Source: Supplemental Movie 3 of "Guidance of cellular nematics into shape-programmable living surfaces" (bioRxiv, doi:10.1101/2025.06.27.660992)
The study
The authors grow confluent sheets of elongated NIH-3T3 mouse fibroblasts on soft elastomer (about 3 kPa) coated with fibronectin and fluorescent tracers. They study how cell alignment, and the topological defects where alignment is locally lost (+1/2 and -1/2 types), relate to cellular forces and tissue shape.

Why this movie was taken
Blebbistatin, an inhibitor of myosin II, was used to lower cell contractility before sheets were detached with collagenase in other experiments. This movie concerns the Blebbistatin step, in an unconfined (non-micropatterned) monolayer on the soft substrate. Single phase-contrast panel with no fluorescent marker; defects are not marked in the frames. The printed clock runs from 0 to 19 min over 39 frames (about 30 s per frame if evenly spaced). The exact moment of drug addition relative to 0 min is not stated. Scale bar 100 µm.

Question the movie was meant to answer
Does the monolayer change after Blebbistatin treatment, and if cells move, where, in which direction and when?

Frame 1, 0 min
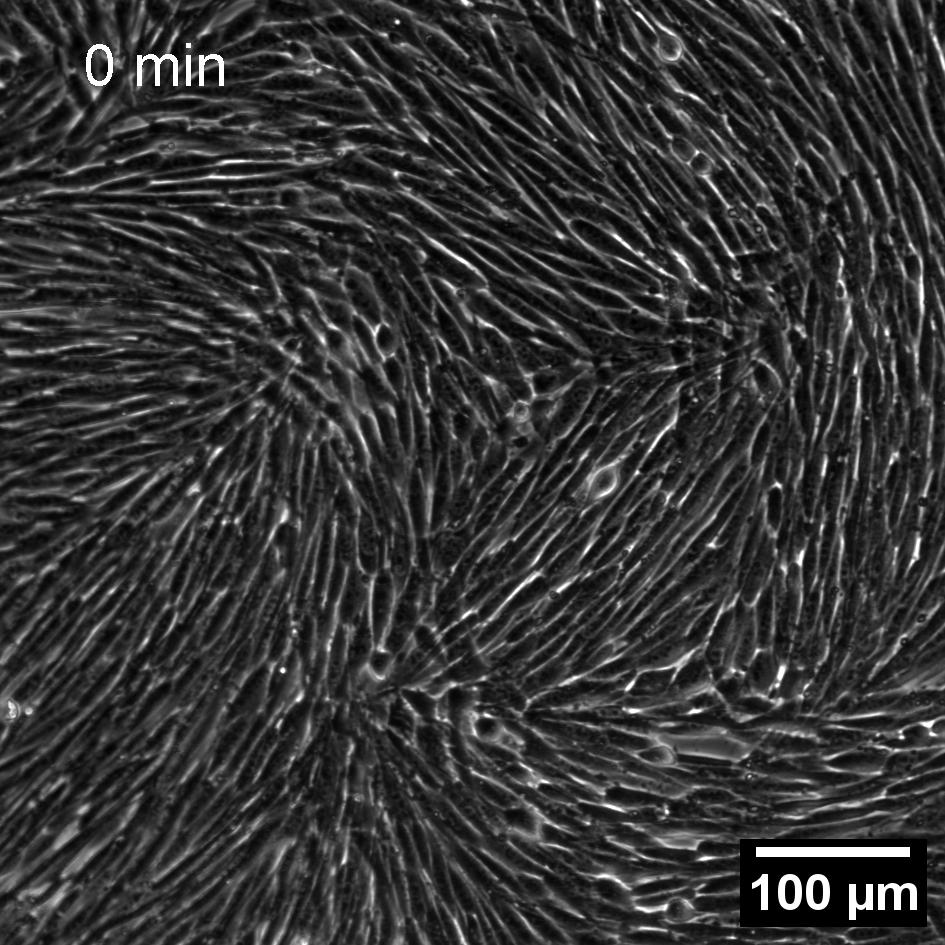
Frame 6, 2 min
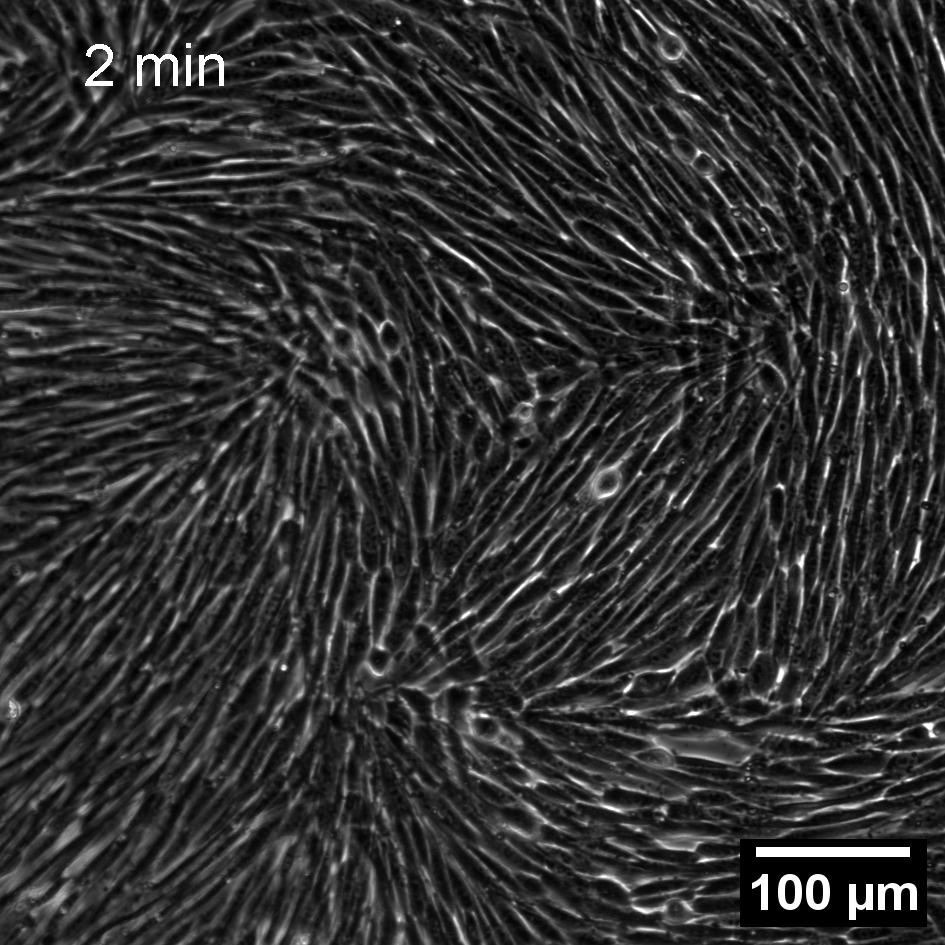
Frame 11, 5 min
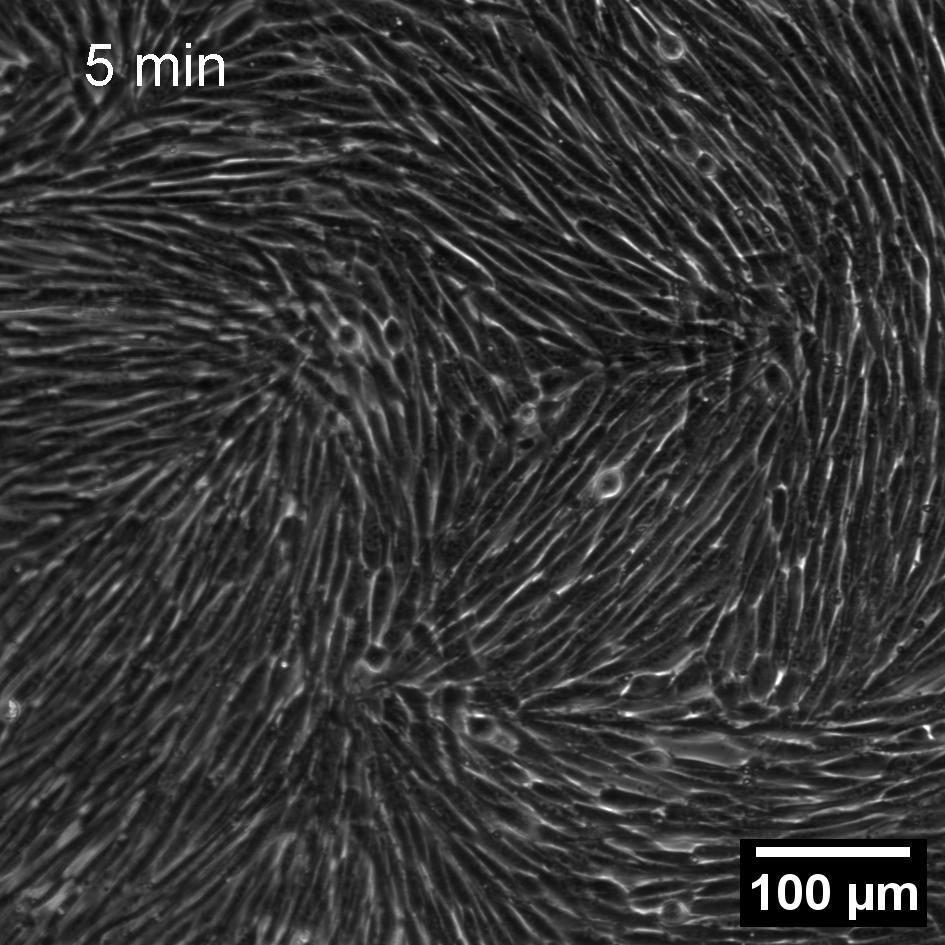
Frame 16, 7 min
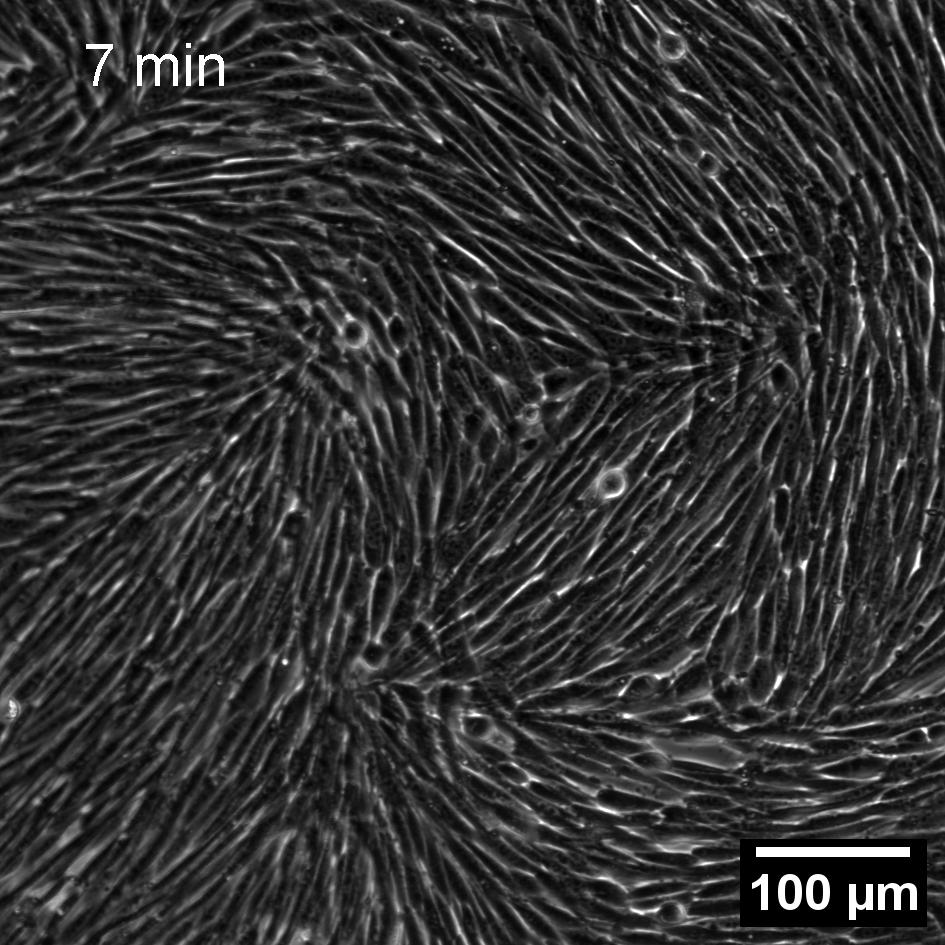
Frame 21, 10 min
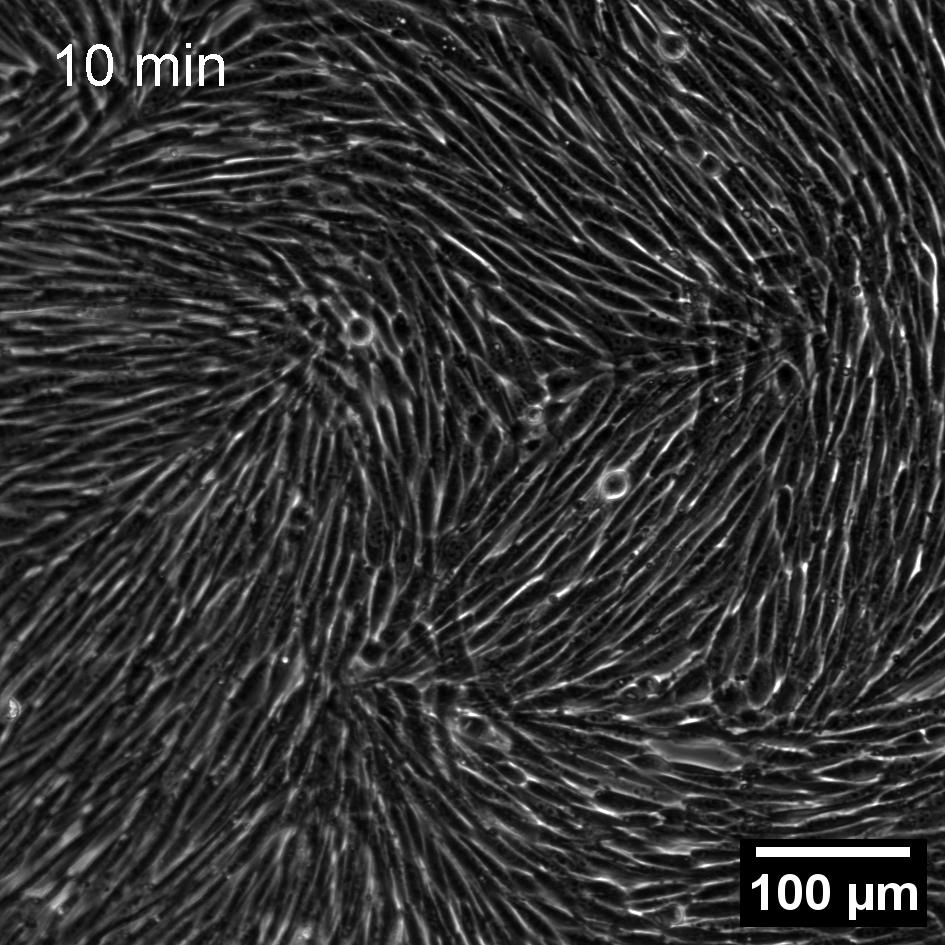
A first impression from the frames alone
Two antiparallel cores shear the sheet between them, so relaxation may include a circulating component. Seen: cells at the upper core travel about 25 µm one way, and cells at the core roughly 200 µm below it travel about 15 µm the opposite way. Cells in the lower part of the column ahead of the close-up core also drift several µm toward the lower domain. Inference: the two opposed shifts imply a relative shear of roughly 0.2 across the intervening band, which could rotate the cells there by several degrees. Together with the drift ahead of the close-up core, they would form a circulation round the oblique domain, whose rounded cell moves only about 10 µm. Defect arrangement, and not only each core's own stress, may therefore set the strain field. Independent core recoil could give the same shear without true circulation.

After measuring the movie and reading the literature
Relaxing fibroblast sheet turns between opposed defects
In one field of view, after myosin was inhibited in an aligned fibroblast sheet on soft gel, the cells between opposite-facing alignment defects turned by about three to five degrees, and a simple model of the gel springing back from tension along the cells predicts most of the movement but not its fine rotation pattern.

What could not be tested comes first. This is one field in one movie, without beads, with unknown drug onset; no other movie shows Blebbistatin alone.

The observation holds. Cells at the two upper +1/2 cores move 28 and 25 µm, cells at the lower core 15 µm, and the domain between them about 9.5 µm. The cores are nearly opposed in polarity and about 200 µm apart, but their motions are only about 110° apart: the sideways parts oppose, while upper-left and lower cells both also move up the image. The velocity gradient in the band is about 0.14, below the 0.2 guessed.

The circulation guessed at is present in the mean. All four sides of a loop round the domain move clockwise, turning it by 4.9°; four of four loops are clockwise (2.7-4.9°). Direct matching of the first and last frames gives 3.4-4.8°. It is not rigid rotation: the domain also shears. Cell alignment turned with the tissue, about 8° in the band and 5° in the domain, roughly as passive rods would.

Would a plain elastic gel do this? From the first frame I assumed equal tension along every cell and let the gel recoil, with one amplitude and an offset. This explains 77-82% of displacement variance and 4.4° of rotation. Fitted only outside the domain, it predicts the inside with R2 0.85. None of 400 false textures came near, though these overlap. Untreated cells did not move so (4 of 4 windows), and the field reversed when Movie 4's sheet detached; weak positives in Movie 2, which had no Blebbistatin, limit specificity.

The model also fails in places. It gives 1.0° rather than 2.7° inside the domain, over-predicts rotation in the band, and explains almost none of the vorticity point by point (R2 0.01, correlation 0.66-0.71). Uneven tension, uneven gel or some active relaxation could fill the gap.

The reader's claim that arrangement matters beyond each core is partly supported. Sources near the cores alone give 3.4-3.7° once rescaled, most of the turn. But the displacement inside the domain fits clearly better with the bend wall along its lower edge (R2 0.76-0.80 against 0.48-0.57). The response is a linear sum, so no cooperation between defects is needed.

The source paper already gives the mechanism and single-defect averages (Fig. S3), but no rotation between defects in what I read. Vorticity beside +1/2 defects is known in active flows. I rate this a real, mostly explained new case of a known kind. Applying the same analysis to the paper's 10 bead positions would settle it.

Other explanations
1. Core recoil only (about 15% that it suffices). For: keeping model traction only within 75 µm of the four cores and refitting the amplitude gives 3.4-3.7° of 4.9° and R2 0.57-0.66, so cores account for most of the loop rotation. Windowed single-defect templates also give the band shear (about -0.10 to -0.14, common amplitude). Against: R2 inside the domain is 0.48-0.57 with cores only, 0.76-0.80 when the lower bend wall is added with no extra parameter, and 0.82-0.87 for the full texture. The templates give 0.7-3.0°, but their windows create edge forces. Because elasticity is linear, 'arrangement' and 'sum of core stresses' are not truly opposed. 
2. Defect positions alone. Four defects with a constant background: R2 0.51, 2.4°; adding a fitted linear background: 0.76, 4.2°. The surrounding texture is needed. 
3. Some active or uneven relaxation (about 15% as an added part). The 1.6° shortfall in the inner loop leaves room for it; uneven tension or gel thickness would do the same. Untreated sheets do not move like this over similar times. 
4. Stage drift, rotation or focus (under 2%): drift cannot give opposed motions, and local rotation runs from -12.6° to +11.0°.

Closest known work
Nearest: the source preprint 10.1101/2025.06.27.660992 (opened; no PMC id used): same recoil and mechanism, averaged round single defects. Left as new: the rotation of cells between defects in one multi-defect field, and its prediction from a single phase image. 
PMC8791053 (opened, passages): theory of flow round isolated defects in viscous, frictional active nematics; shear vorticity by cores, vortex size set by defect spacing. Same type of source; steady flow rather than one-off elastic recoil. 
PMC10019763 (opened, passages): C2C12 sheets, two counter-rotating vortices at +1/2 defects, core flow toward the tail. Active flow over hours, opposite direction. 
PMC9120158 (not opened, search abstract): antiparallel endothelial streams on grooves; different cause. 
Seven searches found no report of this rotation; they cover PMC titles and abstracts only.

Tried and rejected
Drift or splice artefact. Strictly opposite core motion (about 110° apart). Uniform shear of 0.2 (about 0.14 in du/dy). Turning as a rigid block: rotation varies between loops and the domain also shears by 0.13. Very compliant-limit thin layer (H 30 µm, R2 0.54). 400 false textures. First direct-match check was capped at ±6 px, so repeated with ±14 px. Left-right flip of the same texture fits with R2 0.40 but the wrong sign; 90° turn 0.28 with the right sign. Ordinary untreated motion (Movie 1).

